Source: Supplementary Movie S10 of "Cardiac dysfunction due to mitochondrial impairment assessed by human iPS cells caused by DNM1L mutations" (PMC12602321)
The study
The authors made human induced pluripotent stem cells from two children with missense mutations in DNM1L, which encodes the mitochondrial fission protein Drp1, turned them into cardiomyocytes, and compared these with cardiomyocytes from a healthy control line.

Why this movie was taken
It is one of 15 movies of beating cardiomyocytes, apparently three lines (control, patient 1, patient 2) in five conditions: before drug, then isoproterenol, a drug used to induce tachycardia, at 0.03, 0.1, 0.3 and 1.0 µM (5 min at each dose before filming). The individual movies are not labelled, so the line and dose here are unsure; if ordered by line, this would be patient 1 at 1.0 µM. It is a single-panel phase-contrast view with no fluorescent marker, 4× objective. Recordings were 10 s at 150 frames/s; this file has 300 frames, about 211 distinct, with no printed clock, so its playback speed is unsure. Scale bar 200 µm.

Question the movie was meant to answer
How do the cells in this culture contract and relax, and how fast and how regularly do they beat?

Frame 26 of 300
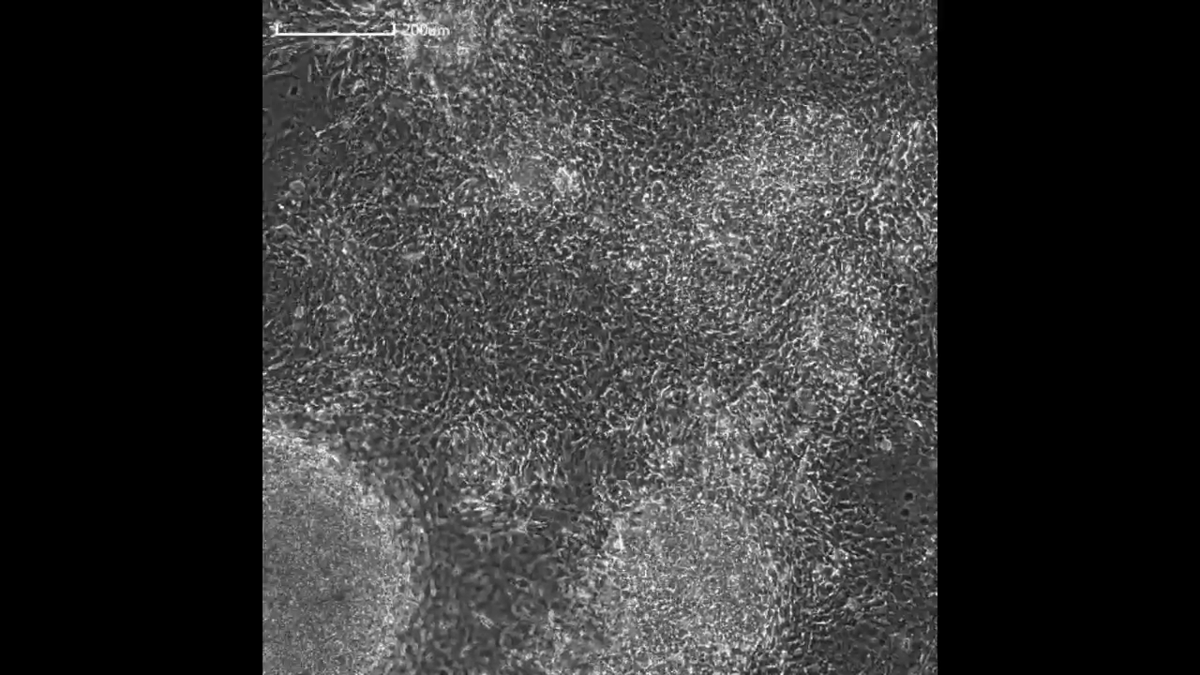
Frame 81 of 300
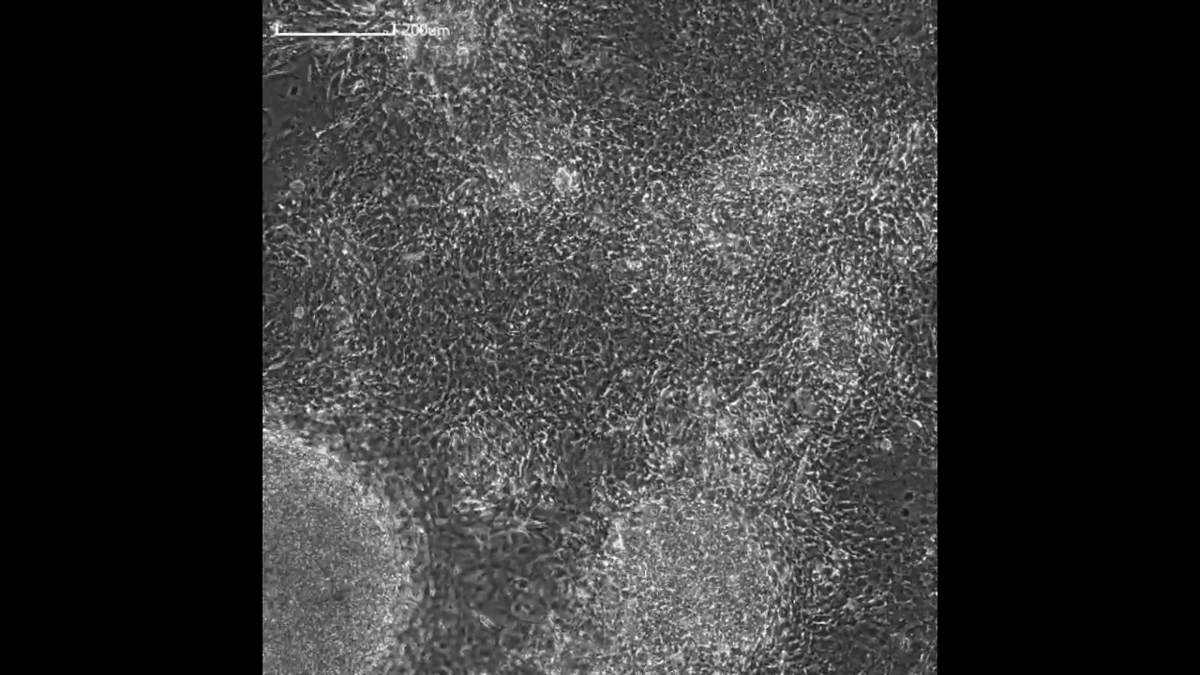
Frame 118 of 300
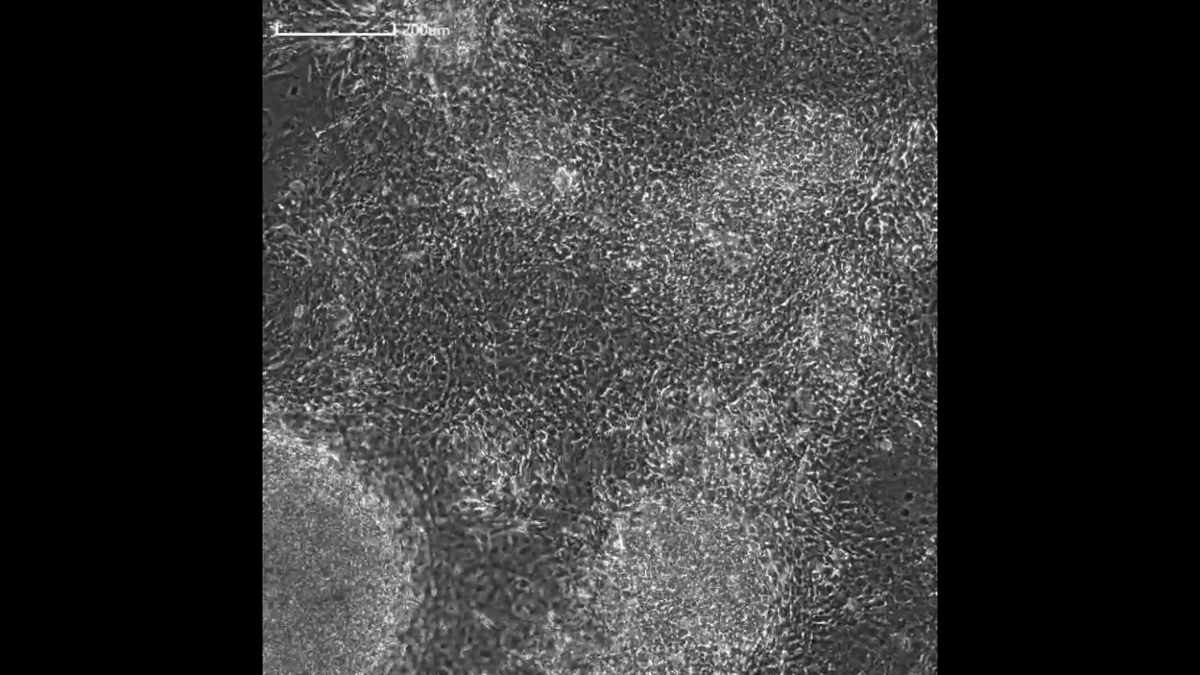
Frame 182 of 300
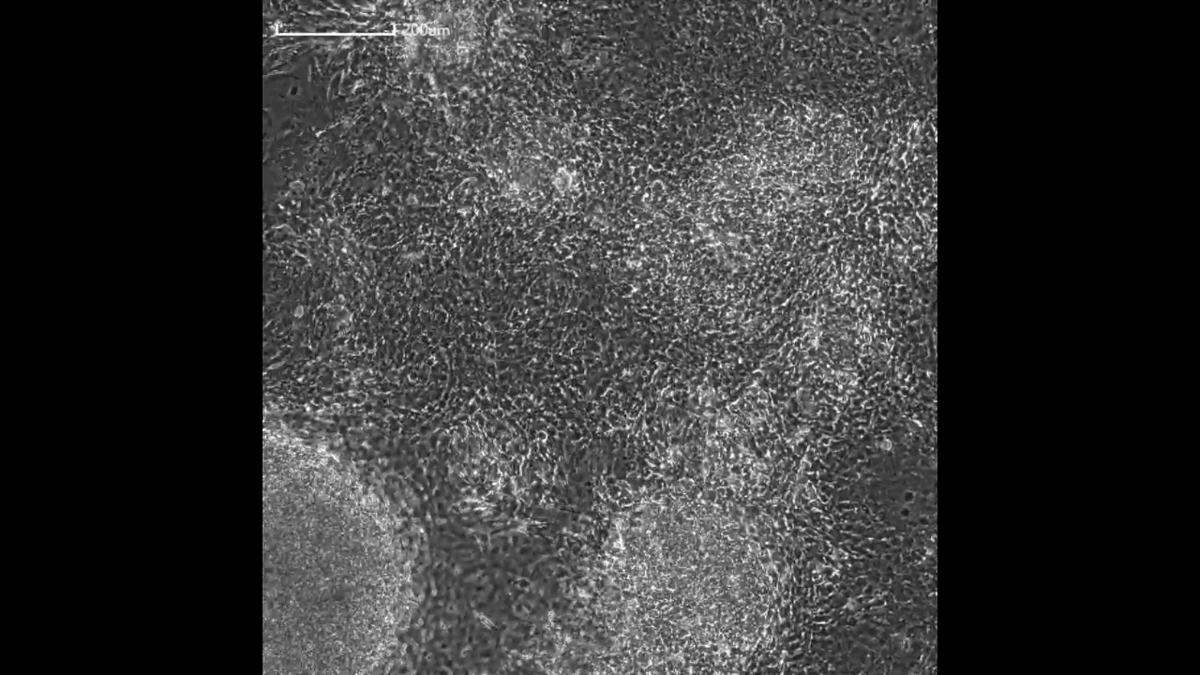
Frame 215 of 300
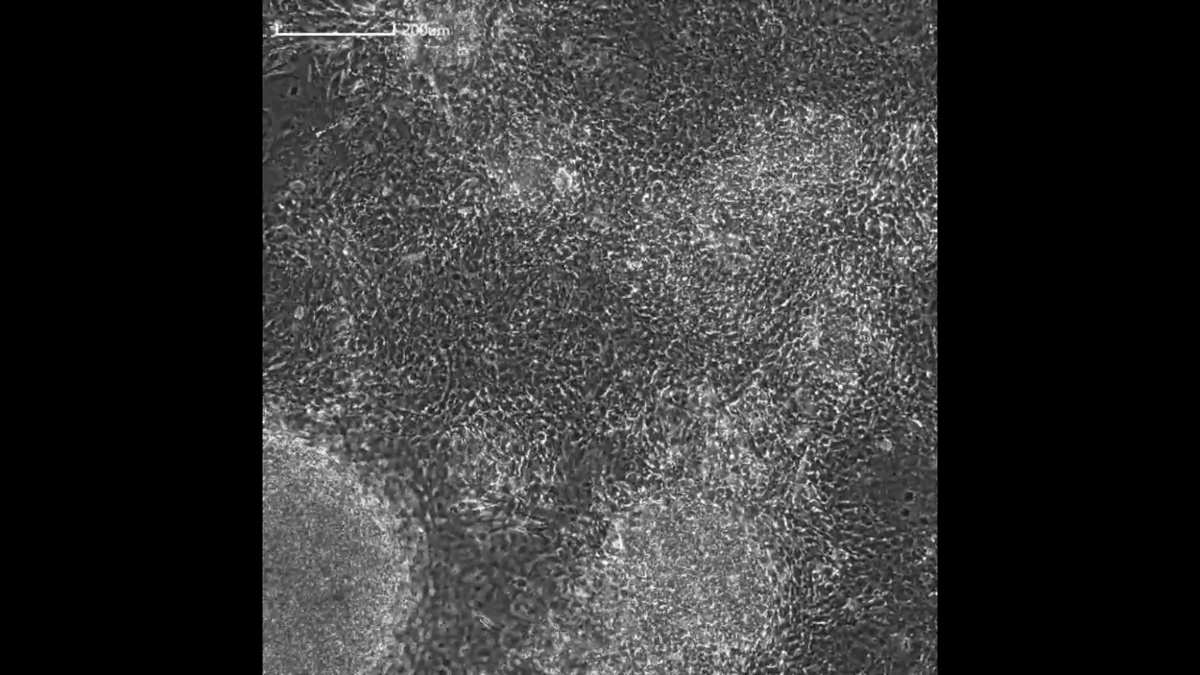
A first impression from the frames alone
A late beat with the alternative activation pattern comes two beats before the dropout, after beat intervals had crept longer. Seen: onsets at 27, 48, 70, 93 and 119 give intervals of 21, 22, 23 and 26 frames. The 26-frame beat at 119 is the first with the alternative pattern: movement leads from the upper and central sheet, and the gap cells are not tugged toward the mound. One ordinary beat follows at 141, then the sheet pauses until 183. That beat again has the alternative pattern. Inference: the usual pacemaker may slow until a second region captures the sheet, so 119 and 183 would be two takeovers from one unstable competition and the dropout would not be isolated. A difficulty is that the alternative site waits 26 frames the first time and 41-42 the second, so it is not a simple fixed-rate escape pacemaker. The slowing is only 1-2 frames per beat, near the timing limit, and the first interval (24) does not fit a steady trend.

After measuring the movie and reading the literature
Late heartbeats start from a second place
In a dish of human heart cells, the only two clearly late beats among 13 in a ten-second film both began moving at the top instead of the right, which could mean that a backup starter stepped in; the gradual slowing said to warn of the first of them is not established.

A sheet of heart muscle cells normally beats from whichever region fires first. In this 10 s film, presumed patient 1 at 1.0 uM isoproterenol, ordinary beats come about every 22 frames (0.73 s) and begin at the right edge. Two of 13 beats do not. Only motion is seen, so what drives them electrically is untested.

The beat at 118 arrives after 25.8 frames and that at 182 after 41.3; relaxation timing agrees (25.85 and 41.2). Both start toward the top. Their maps correlate at 0.87 with each other and 0.48-0.64 with ordinary beats, and the top-versus-right order reverses in these 2 and none of the other 11. Cells between dome and mound are first pulled right in 8 of 8 ordinary beats measured and in neither alternative beat. That second sign is weaker: one S8 beat with ordinary timing also lacks it. The first reader saw the late alternative beat correctly.

The warning sign is not established. Reliable intervals before 118 are 22.1 and 22.75 frames. A larger step (21.5 to 22.6) ends in an ordinary beat. Earlier intervals fall in a first second damaged by compression. No lengthening precedes the dropout.

S8 and S9, presumed lower doses in the same field, run evenly outside the damaged start with right-first gradients in 23 of 23 mapped beats. None of the five films opened clearly repeats the event. S6, presumed pre-drug, partly resembles the alternative pattern but fits both templates equally; a return to the pre-drug route is only a lead.

The best reading, at about 55%, is backup capture by another region when the usual impulse fails to arrive. The evidence is split. Across the first event the right edge took 48.5 frames instead of about 44, as if its source slowed or was reset. Across the second it took 65.0, close to three undisturbed cycles, as if the source kept time and was blocked. The backup's unequal waits argue against a fixed escape clock. No local contraction appears at the missed beat, but sources outside the view cannot be checked.

The source paper reports rates and speeds; I found no analysis of rhythm or beat origin in its text, Fig. 5 or Figs S5-S6. The kind is known: in mouse monolayers longer intervals accompany larger pattern changes, and takeover by another region is described. Site switching and its response to isoproterenol are known in rat monolayers. What is new is one small example, two beats in one field. Nothing here ties it to DNM1L or to dose. Minutes-long 150 frames/s recordings with voltage mapping would decide it.

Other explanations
1. Intermittent block or a changed exit route from a source outside the view (about 35%). For: the right edge's 65.0 frames across the dropout fits three undisturbed cycles; sources are not visible; 41.3 is near two cycles (1.87 x 22). Against: 41.3 is about 3 frames short of two cycles, the first event is 1.17 cycles, and the right edge did not keep time across it (48.5 against 44). Frames 156-181 show only fading relaxation and diffuse frame refresh (for example at 164), no local contraction in view. A mixture, block at the right plus backup at the top, is also possible and not separable here.
2. Sampling or codec artefact (about 5%). For: beats 118 and 182 share a sub-frame phase (.43, .50) that no ordinary S10 beat has, and S8 beat 164 shows the gap tug can be missed. Against: the top/right order reverses in sign in these 2 beats and in none of the other 11; relaxation timing confirms the delays; both beats lie far from the damaged first second and the frame-251 refresh.
3. Passive mechanics after a longer rest (about 5%). For: slow S6 beats also lack the tug and the left-right gradient. Against: 25.8 frames, about 17% longer than normal, gives the same map as 41.3, whereas 23.5 gives an ordinary map.

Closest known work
Nearest: PMC9541716 (opened at passages). Murine cardiomyocyte monolayers on electrode arrays: the origin of excitation switches abruptly, activity starts at the periphery, longer interbeat intervals go with larger changes of activation pattern, and the Discussion describes another region taking over when the primary one slows. Same: late beat with new pattern, and the proposed mechanism. Left as new: only an example in human patient iPS-derived cells under presumed high isoproterenol, two events, motion only.
PMC4452796 (opened at passages): neonatal rat monolayers with several initiation sites driving in turn; isoproterenol tended to reduce sites and instability. Differs: here switching is seen at the presumed highest dose.
PMC7770336 (opened at passages): two competing atrial pacemakers preferring fast and slow rates, with drug-driven site shifts. Differs: intact atrium.
PMC6773847, PMC9135279: seen in search only, not opened; beat rate variability in stem-cell cardiomyocytes and software for pacemaker origin.

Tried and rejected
Creeping slowing as a precursor: not established. First-second irregularities (beat 2 here, frames 20-60 of S9) as real arrhythmia: set aside because the encoder damages the start of the files. A hidden local beat during the pause: none found in view. Apparent dropouts in S8 and S15 from the automatic detector: missed detections, beats present in the traces. Peak-displacement vector correlation: unusable, flow failed at the masked scale bar. Missing gap tug as a stand-alone marker: rejected because S8 beat 164 also lacks it.

